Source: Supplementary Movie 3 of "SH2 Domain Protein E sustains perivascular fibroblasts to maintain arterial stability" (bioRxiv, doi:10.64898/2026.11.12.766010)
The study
She is an adaptor protein linked to ABL kinase signalling and expressed in vascular endothelium and endocardium. Earlier work showed that she mutant embryos lose blood circulation at about 4–5 days post-fertilization (dpf). The authors compare the vessels, surrounding cells and hearts of mutants and wild-type siblings.

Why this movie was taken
It is part of the examination of the heart, used to measure the minimum and maximum dimensions of each chamber and of the outflow tract during the heartbeat. Live brightfield, ventral view, 4 dpf, before overt pericardial edema, 20x objective, one consistent cardiac plane; no fluorescent marker. Left: wild-type sibling (she+/+). Right: homozygous mutant (she-/-). Labels mark the atrium, ventricle and bulbus arteriosus (BA, the outflow tract). One image every 62 ms for about 10 s, played at 10 frames per second. No scale bar is visible in the frames supplied.

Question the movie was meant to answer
How do the atrium, ventricle and BA change in size and shape during the heartbeat, and do the two genotypes differ?

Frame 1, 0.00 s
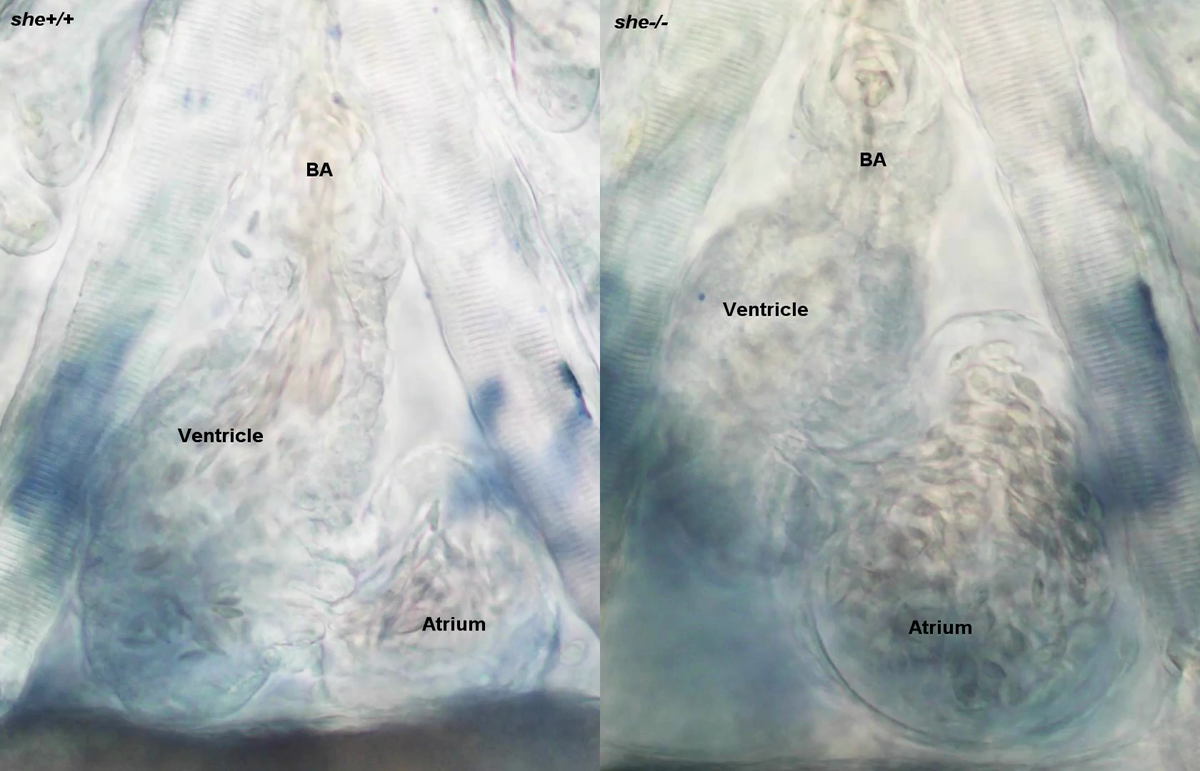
The two-chambered heart of a 4 dpf zebrafish pumps blood in series: the thin-walled atrium fills from the veins and contracts, the more muscular ventricle receives that blood through the atrioventricular canal and ejects it, and the elastic bulbus arteriosus (BA) stretches with each ejection and recoils to smooth flow toward the gill arches. Endocardium, which expresses She, lines the chambers, and valves normally keep flow one-way. The movie tests whether losing She alters this filling and emptying before overt edema can distort the heart.

In the wild-type sibling, the ventricle is already ejecting: elongated blood cells run from its lumen as a continuous blood-tinted column through the narrow outlet into a broad, cell-filled BA. Its atrium is small and holds a compact group of cells, as expected when refilling has begun.

In the mutant, blood is concentrated in a large, rounded atrium packed with erythrocytes, while the ventricle is compact with few distinguishable cells. Its BA is probably the thick-walled round chamber just beyond the narrow neck; the lumen of that chamber is open and holds erythrocytes. This fits late ventricular ejection with atrial filling, since the two hearts are not synchronised, but blood held upstream of a poorly filling ventricle is possible. Only the following beats can separate these.

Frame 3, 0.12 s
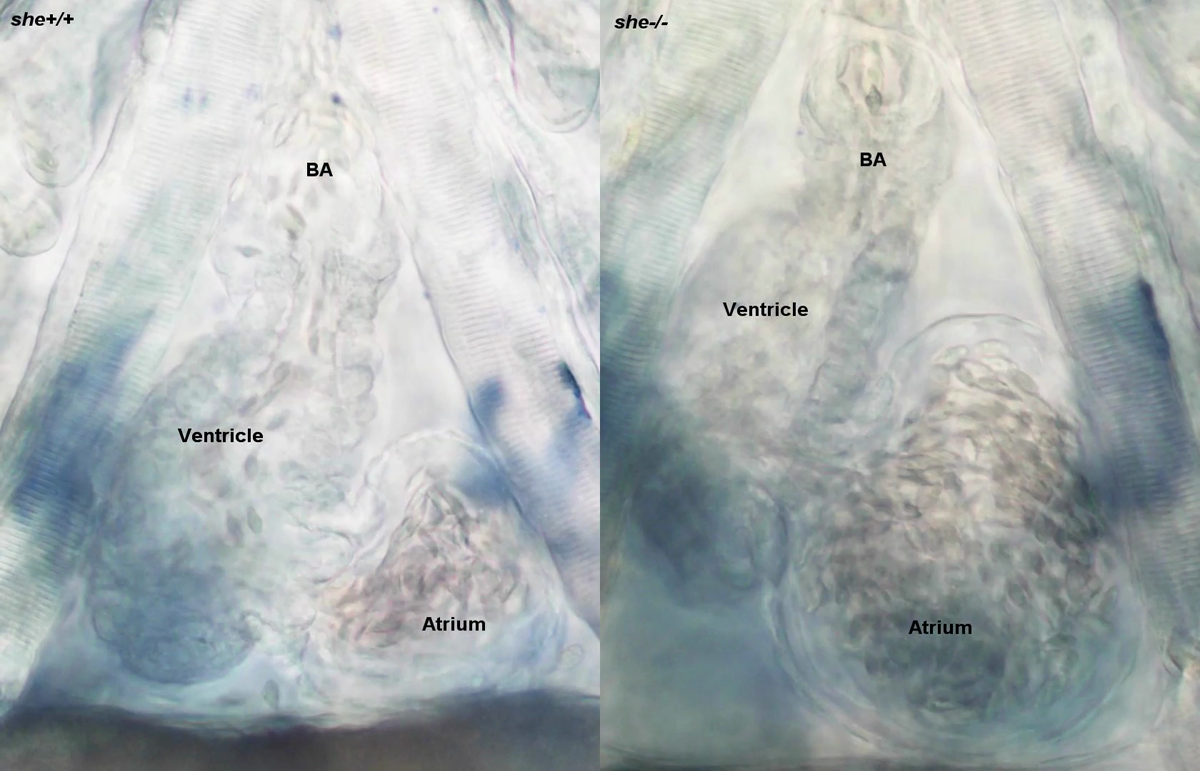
The wild-type ventricle is finishing ejection while its atrium refills. The dense blood column that joined ventricle to BA thins by 0.06 s and has broken up by 0.12 s, leaving scattered erythrocytes in a broad BA. The ventricle narrows and keeps only a few cells. Meanwhile erythrocytes pack the atrium more densely, presumably venous inflow held behind a closed atrioventricular valve, though the leaflets cannot be resolved.

The mutant heart is also just past ejection. Its round BA chamber recoils, the lumen narrowing by roughly 13% from 0.00 to 0.12 s, and the erythrocytes in it thin to a few. This is the elastic rebound expected of a BA that was stretched by an ejection before the recording began, so the mutant ventricle does deliver blood to it. No new column passes the neck. The atrium stays distended and packed, with cells now crowding toward the atrioventricular canal. The ventricle is at its smallest and its wall facing the atrium appears as a thick band, with a faint cluster of cells near the inlet, so it is probably in early relaxation.

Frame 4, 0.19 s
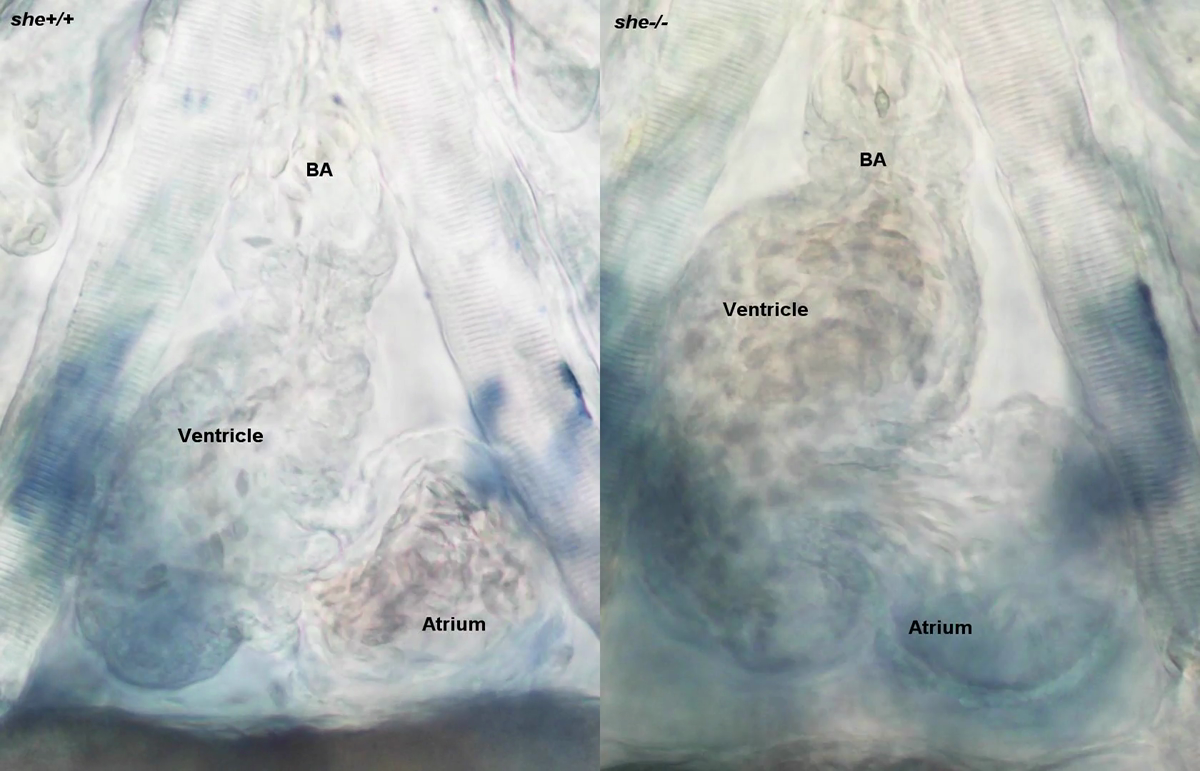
The mutant atrium contracts and fills its ventricle in a single frame interval of about 62 ms. The atrium, packed with erythrocytes at 0.12 s, is now small and nearly clear. The last cells stream as stretched streaks, blurred by their speed, through the atrioventricular canal, and the ventricle has swollen into a broad, rounded chamber full of blood. The 0.12 s state was therefore a relaxing ventricle about to fill. This weakens the idea of a blocked inlet or a ventricle that cannot fill, since atrial contraction and atrioventricular flow clearly work in this beat. The BA has recoiled further, close to its narrowest, and holds only a few cells, as expected just before ejection. The next ventricular contraction will show how far it stretches.

The wild-type heart stays near end-systole. Few erythrocytes remain in its ventricle and BA, and the outlet between them looks narrower, while the atrium stays packed with blood, primed for its own contraction.

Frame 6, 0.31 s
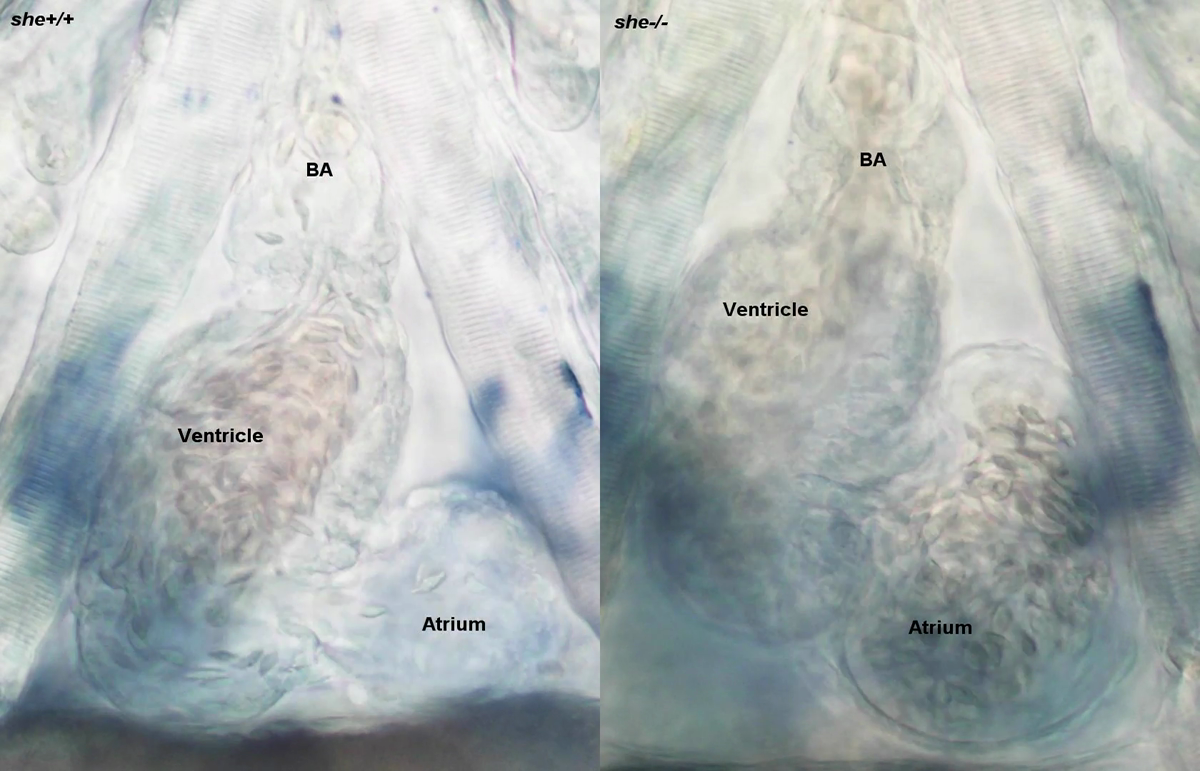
The mutant ventricle now ejects, and its BA stretches to take the blood. At 0.25 s the ventricular blood tapers into the neck and the round BA chamber beyond it fills. By 0.31 s the ventricle has shrunk, a column runs through the neck, and the BA lumen is roughly 30% wider than in the preceding frames. The outlet is therefore open and the BA compliant. The column is slim where it crosses the neck, but the sibling's neck is slim too, so this does not show narrowing. Erythrocytes already repack the mutant atrium at 0.25 s, while its ventricle still looks nearly full. They first gather away from the atrioventricular canal, which favours venous inflow over backflow through the valve, though some leak cannot be excluded.

The wild-type heart performs the preceding step: its atrium drives a streaked jet through the canal at 0.25 s, and by 0.31 s it is nearly clear and the ventricle packed. Its BA receives no new column, presumably because the outflow valve is closed. The opposite states of the two hearts are thus largely a phase offset; genotype differences need matched phases.

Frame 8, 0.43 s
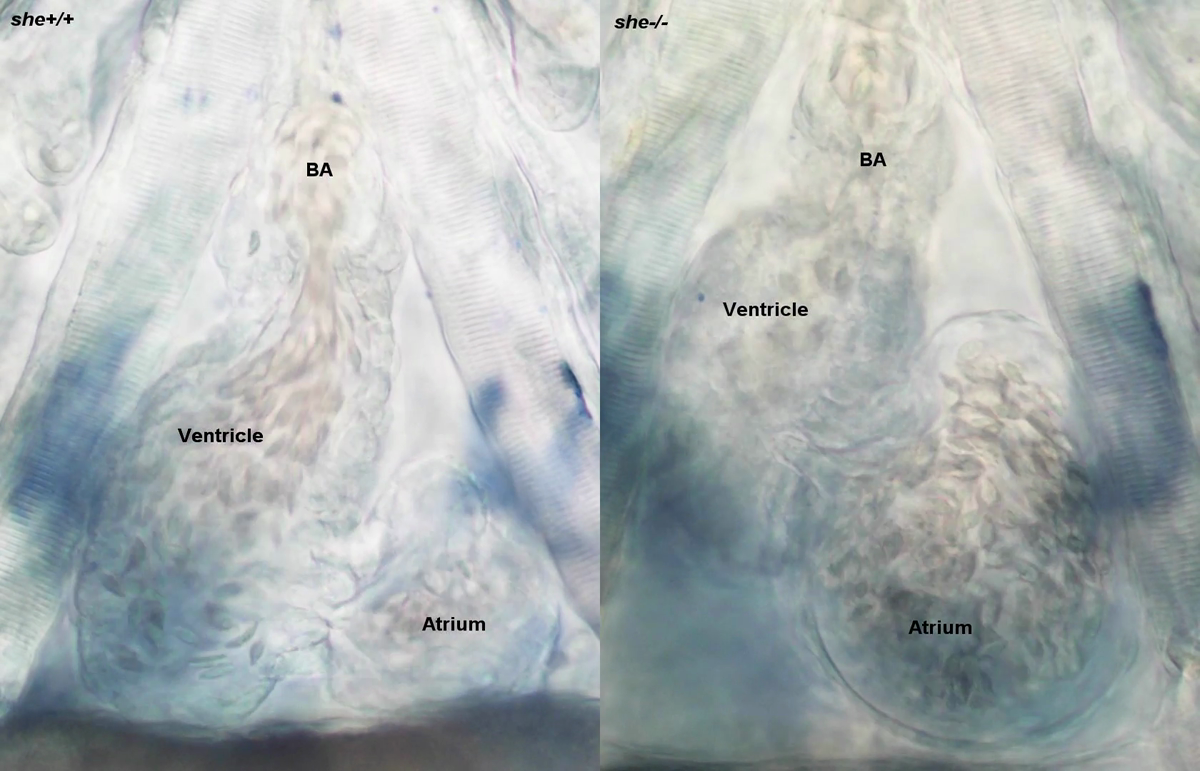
The wild-type ventricle begins its next ejection. At 0.37 s its packed erythrocytes align and converge on the outlet, and by 0.43 s they form a continuous column through the narrow neck into the BA, which fills with cells. Outflow resistance must therefore have been overcome within about one frame, presumably as ventricular pressure opened the valve. Erythrocytes begin to gather in the wild-type atrium as the ventricle empties, consistent with venous refilling.

The mutant ventricle is finishing ejection. Its lower wall draws in and its lumen pales to scattered cells. The column in the neck fades, while the round BA chamber stays stretched through 0.37 s and has only begun to recoil at 0.43 s, still holding blood. It is acting as the elastic reservoir, passing blood on after the ventricle has emptied. The mutant atrium expands into the vacated space and stays densely packed, so venous return to it is intact in this beat.

The mutant heart is back in its 0.00 s state, giving a cycle of about 0.43 s within the coarse sampling. The wild-type heart is slightly short of its own 0.00 s stage, so its cycle is probably a little longer. Neither difference is secure from one beat.

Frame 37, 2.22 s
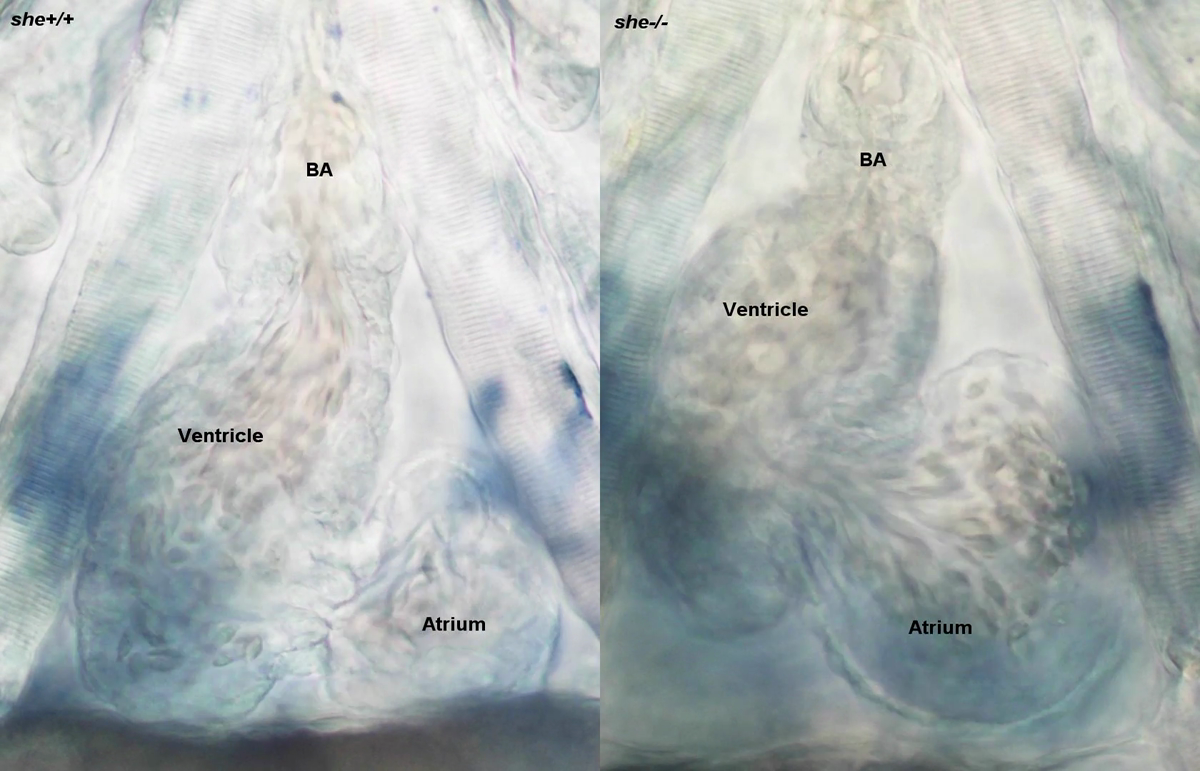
Both hearts are keeping a regular atrium-to-ventricle sequence about four beats later, so conduction and chamber coupling appear intact in the mutant. The wild-type ventricle is again ejecting, with an erythrocyte column running into a BA full of cells. The mutant atrium, still distended at 2.16 s, is now contracting and drives converging streaks of cells through the atrioventricular canal.

This phase shift refines the single-beat estimate: the wild-type cycle averages about 0.44–0.45 s and the mutant about 0.41 s, so the mutant heart is not slow.

At matched phases, the mutant's full atrium looks much larger than its sibling's, covering roughly twice the area at similar magnification. Its BA has recoiled to a narrow lumen with few cells at 2.16–2.22 s, which is the stage just before ejection, so it cannot be compared with the filled sibling BA in this frame. The mutant ventricle looks tinted at its smallest, but the surrounding mutant tissue is equally warm in tone, so residual blood and incomplete emptying are not established. Differences in heart orientation or focal plane may also contribute to the size contrast.

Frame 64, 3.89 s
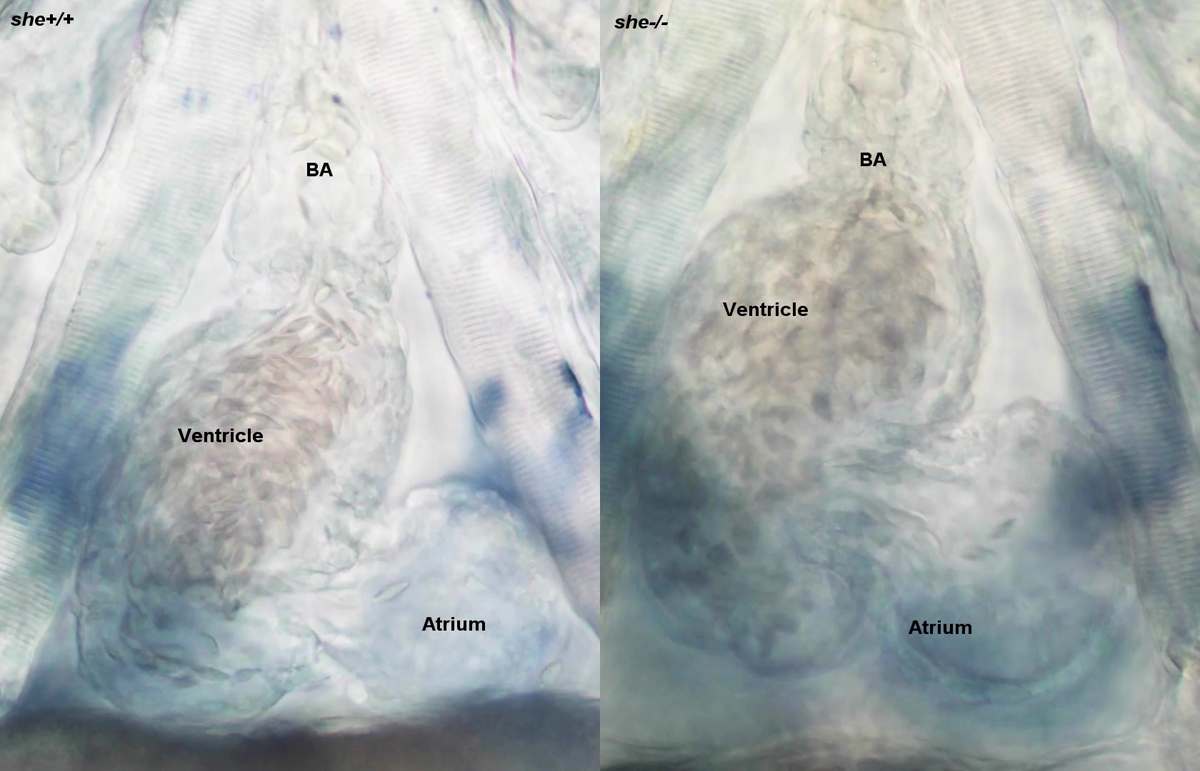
Both hearts have kept a regular rhythm, and their beats now coincide: both atria are packed at 3.83 s and nearly empty by 3.89 s, with both ventricles full. The mutant led by about two frames at first, so it has completed roughly nine beats to its sibling's eight. This supports cycles near 0.41 and 0.45 s, perhaps a mild compensatory tachycardia, though individual variation could explain it.

Matched phases show the mutant atrium filling to a much larger size yet clearing almost completely, which argues against weak atrial contraction as the cause of its distension. The mutant ventricle fills into a broad, rounded chamber in the focal plane, whereas the wild-type one is more elongated. During ejection the mutant BA distends strongly: its lumen widens by about 40% between 3.52 and 3.58 s and fills with cells, then recoils to its narrow state by 3.89 s. A rigid or closed outlet is therefore unlikely. Resistance farther downstream or excess blood volume could load both the BA and the atrium, but this is a guess. No backward jet is visible through the atrioventricular canal. Without progressive dilation or slowing over these beats, the mutant pump appears altered but stable.

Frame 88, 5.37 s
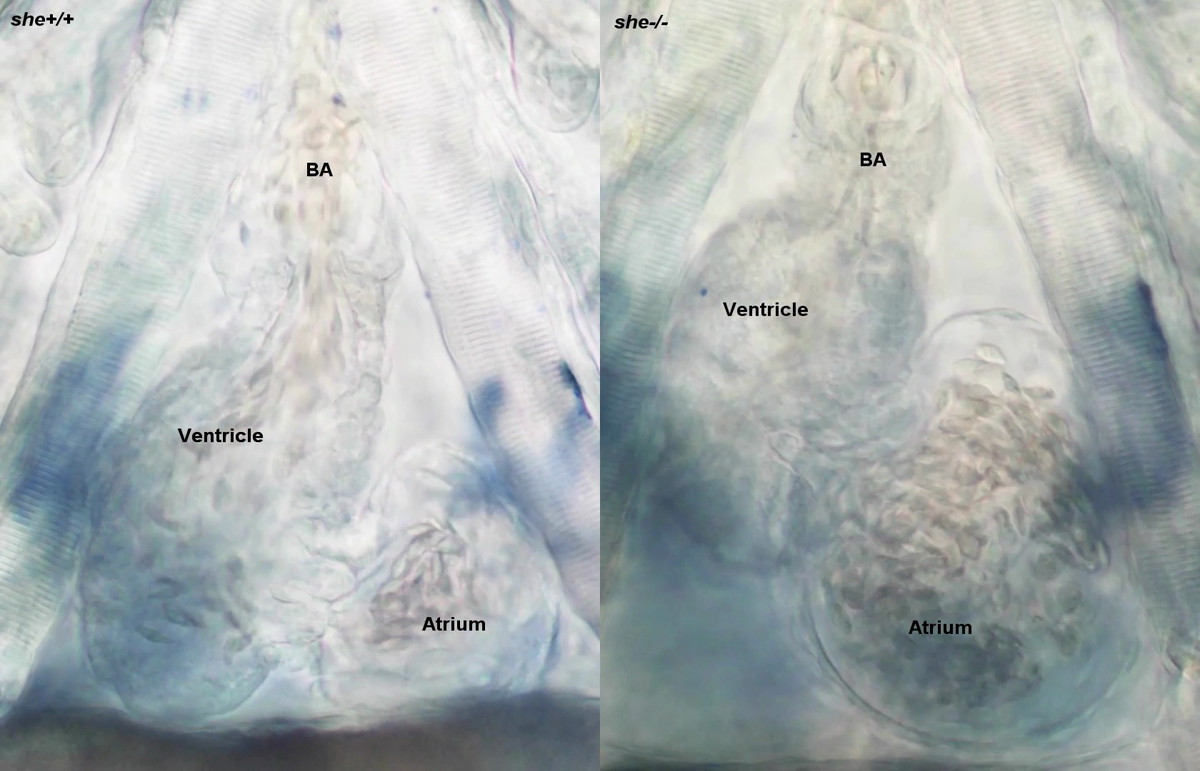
Both hearts keep pumping in the same ordered way, and the mutant's shorter cycle persists. The beats coincided at 3.89 s, but about three beats later the mutant atrium contracts at 5.06 s and its sibling's at 5.19 s, which again fits cycles of about 0.41 and 0.45 s.

This beat separates the two atria by how they refill. The mutant atrium is nearly clear at 5.12 s, receives erythrocytes at 5.19 s while its ventricle still looks full, and is already large and crowded at 5.25 s as the ventricle ejects. The wild-type atrium stays clear while its ventricle is full at 5.25 s and gathers cells gradually as that ventricle empties. Refilling that starts before the ventricle has visibly lost blood favours venous inflow, perhaps under raised pressure, and the first cells again appear away from the atrioventricular canal. Leakage later in the contraction remains possible.

The mutant's ejected blood does reach its BA: the lumen widens by about 35% between 5.19 and 5.25 s, and still holds cells as it recoils at 5.37 s. The wild-type BA carries a broad, cell-rich column at that time. Neither chamber enlarges progressively, so the altered state remains stable.

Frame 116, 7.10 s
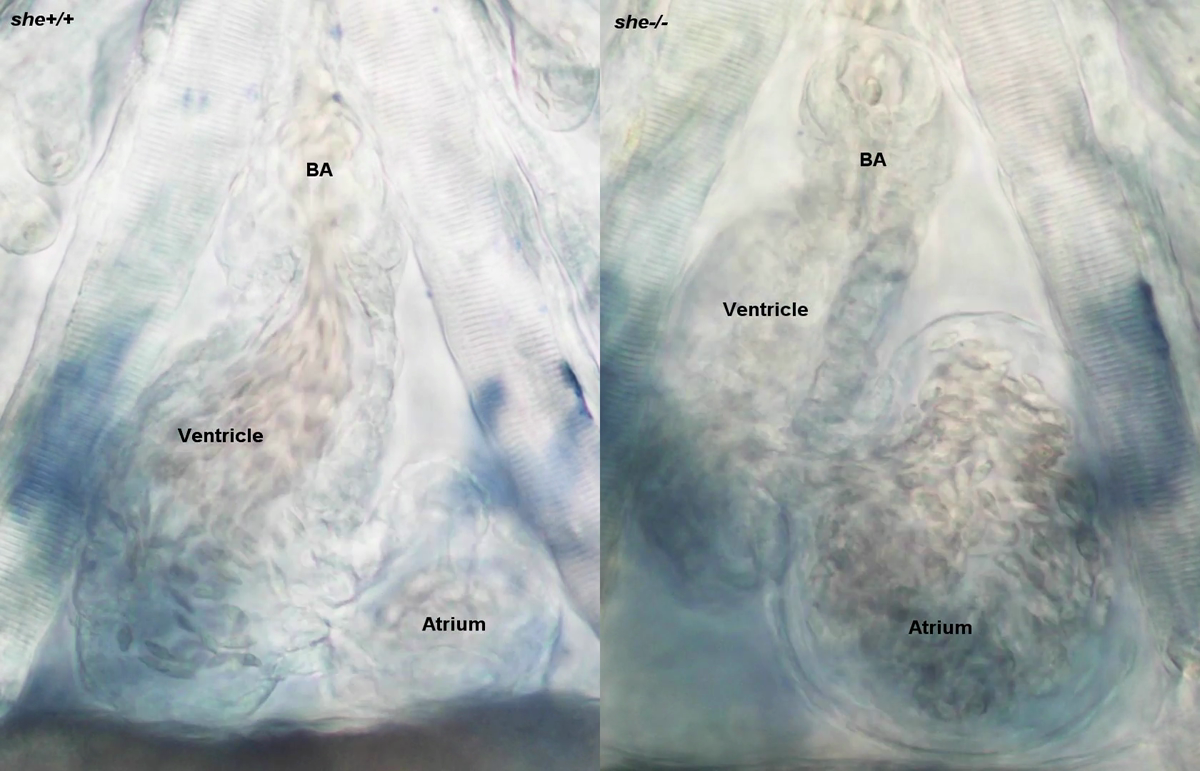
Both hearts are still beating in the same order about four cycles on, at similar rates and without progressive chamber enlargement, so the mutant's altered pumping remains stable.

This beat shows how the mutant atrium stays loaded. It empties between 6.67 and 6.79 s, is already crowded at 6.85 s as the ventricle starts ejecting, then stays large and packed through 7.10 s. The wild-type atrium remains nearly clear at 6.98 and 7.04 s and gathers cells only as its ventricle ejects at 7.10 s. Refilling therefore accompanies ventricular contraction in both, so the mutant's quick start partly reflects earlier ejection; the inference of raised venous pressure rests better on its large refill volume. No backward jet crosses the canal at 6.85 s, favouring venous inflow, though brief leakage could escape 62 ms sampling.

The thick band beside the mutant atrium recurs just before atrial contraction, probably ventricular wall folding as it relaxes. The BA follows the ventricle: its lumen widens by about a third at 6.85 s, peaks around 6.92 s, and has recoiled by 7.10 s with only a couple of cells left inside. The chamber thus stores and releases each stroke, which speaks against a stiff, non-yielding outlet.

